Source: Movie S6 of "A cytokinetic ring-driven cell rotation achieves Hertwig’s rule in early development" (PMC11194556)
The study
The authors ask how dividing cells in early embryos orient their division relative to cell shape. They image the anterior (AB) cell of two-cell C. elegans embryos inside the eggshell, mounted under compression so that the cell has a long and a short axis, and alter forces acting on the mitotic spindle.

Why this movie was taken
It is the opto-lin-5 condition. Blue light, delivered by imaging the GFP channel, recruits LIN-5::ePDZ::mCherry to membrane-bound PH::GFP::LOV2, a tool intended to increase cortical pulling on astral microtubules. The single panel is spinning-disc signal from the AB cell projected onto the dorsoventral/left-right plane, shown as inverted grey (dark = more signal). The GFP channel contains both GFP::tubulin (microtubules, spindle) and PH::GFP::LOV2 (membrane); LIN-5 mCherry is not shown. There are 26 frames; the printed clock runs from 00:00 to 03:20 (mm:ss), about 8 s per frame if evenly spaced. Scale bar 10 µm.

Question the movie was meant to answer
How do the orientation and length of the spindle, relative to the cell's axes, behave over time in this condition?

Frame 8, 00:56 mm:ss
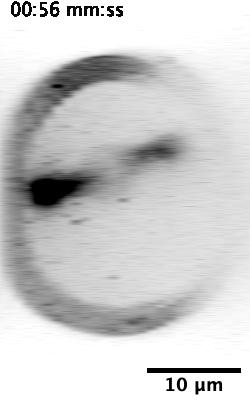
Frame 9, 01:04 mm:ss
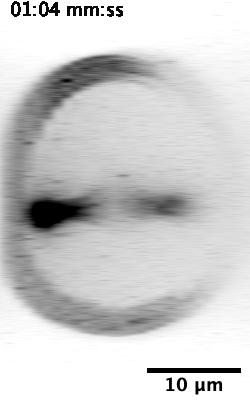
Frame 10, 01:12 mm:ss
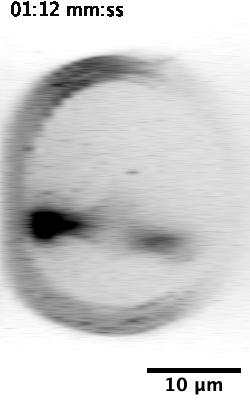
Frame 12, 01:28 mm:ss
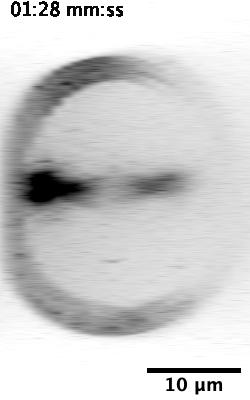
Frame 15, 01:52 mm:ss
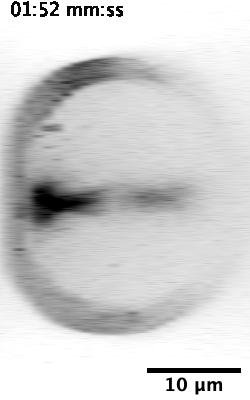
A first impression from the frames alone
The short axis switches from an orientation the spindle returns to into one it escapes from. Seen: at 00:56 the spindle tilts about 20° and by 01:04 is back near 4°. At 02:40 a smaller tilt, about 13° in the opposite sense, grows to about 33°, 70°, 84° and 88° in successive frames. Compression is constant, and the cell is slightly shorter (about 29 µm) when the tilt grows than when it was corrected (about 30 µm). The long-axis shape cue in this plane was therefore, if anything, weaker at the escape. Inference: cell shape alone does not set the stability of the spindle; something that changes around anaphase and furrowing does, such as spindle length, the contractile ring or cortical flow. Extra cortical pulling may hold the poles to the nearest cortex early, and a second mechanism may release them later. One embryo, and the early tilt could have been corrected by an oscillation rather than by a restoring torque.

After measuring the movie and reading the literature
Spindle holds the short axis, then rotates away
With extra pulling on the spindle, it wobbles around the cell's short axis before division and then swings to the long axis around the time the division ring forms, which the authors already report, measure and model as a balance between pulling and ring contraction.

A restoring torque toward the short axis is not demonstrated by this movie. The test it needs, velocity against tilt before anaphase, gave a return slope no different from shuffled angles in S6 and in both S9 opto-lin-5 panels, and set displacement cannot be done on existing footage. What is seen is narrower: the spindle stays within about 20 degrees of the short axis for two and a half minutes, then leaves.

The first reader's angles hold. The tilt is 20 degrees at 00:56, 4 at 01:04, 14 at 02:40 and 33 at 02:48, and the spindle ends near the long axis. The cell is about 1 um shorter along its long axis at the escape. Because the view is a side projection of a z-stack, sideways sliding during acquisition adds apparent tilt; I estimate 4-5 of the early 20 degrees (inference).

Counts: early tilts followed by escape in 2 of 2 opto-lin-5 embryos (S6, S9), and no escape in 1 of 1 opto-lin-5; nmy-2(ts) embryo despite tilts up to 20 degrees. Shape and confinement alone therefore do not account for escape. Myosin and force are not visible in S6, so the mechanism is taken from the paper: 15 opto-lin-5 embryos rotate, 11 with impaired myosin stay.

The shortening that the reader took as a weaker shape cue may be the forming ring drawing the cortex inward (inference). It sits awkwardly with the paper's statement that rotation ends before discernible ingression and its fixed-surface theory. Partial rotation in nmy-2(ts) alone also counts against a purely myosin-driven account.

The switch is the source paper's own conclusion. Fig. 4A,B draw the opposed torques. Fig. S7F plots angular velocity against ring angle in NMY-2::GFP embryos and names the short-axis spindle an unstable fixed point once the ring forms; the theory gives short-axis alignment when pulling dominates. Fig. S3C shows LIN-5 in an opto-lin-5 embryo, enriched at ring and poles in anaphase. An earlier optogenetic study saw a perpendicular spindle return during cytokinesis.

One small detail remains. In S6 the wobble falls from 8 to 2 degrees before the swing. This is not clear in the S9 opto-lin-5 embryo, whose spindle was still moving one frame before escape, and the myosin-impaired embryo quiets without rotating. It is one embryo and is not a finding. The observation is real; its explanation is already published.

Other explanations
1. The early return was a fluctuation, not a restoring torque. Not excluded: slope -0.95 against -1.05 [-1.44, -0.65] shuffled; also -0.77 in S9 opto-lin-5 and -1.01 in the double, both inside their shuffled ranges. The angle does stay within about 20 deg for 150 s, which supports a preferred orientation. For the single 00:56 event about 0.6; against any short-axis preference below 0.1.
2. Early tilt is a z-scan artefact. It contributes a few degrees, not 20, and does not make the final swing. As full explanation 0.05.
3. Spindle elongation or lack of space alone. Against: the opto-lin-5; nmy-2(ts) spindle stays confined on the short axis and does not rotate (1 of 1 seen; n=11 in paper). 0.05.
4. A fall or redistribution of cortical pulling alone. Fig. S3C shows LIN-5 becoming enriched at ring and poles during anaphase in opto-lin-5, so pulling sites do change. Against as sole cause: the double stays on the short axis. 0.05.
5. Chiral cortical flow setting the direction of rotation. Most Fig. 2C traces lie on one side. May bias direction; not tested.

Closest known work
PMC11194556 (source, opened) is nearest: same embryos, same switch, same mechanism. All that is left over is the behaviour of single metaphase tilts and the quiet interval in S6. PMC6214656 (opened, passages): lateral LIN-5 recruitment made the one-cell spindle perpendicular, and it 'switched back to an anterior-posterior orientation during cytokinesis, possibly resulting from geometric constraints'; same pull-then-correct sequence, different stage, local recruitment, no mechanism. PMC6803361 (opened, passages): compressed one-cell embryos show actomyosin-dependent rotational cortical flow; different stage, does not address short-axis spindle stability in the passages read.

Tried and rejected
Principal-axis fit of thresholded signal: failed where cortex was included, replaced by ridge fit for frames 1-22. Return-slope test: not different from shuffled angles in any embryo, so it neither shows nor excludes a restoring torque. Cell height in S9: failed because the search window set the edges, so no claim that narrowing is absent with impaired myosin. Short axis and aspect ratio in S6: the cell fills the panel width. My earlier wording that quieting before rotation was seen in two embryos was too wide: it is one rotating embryo and one that does not rotate.

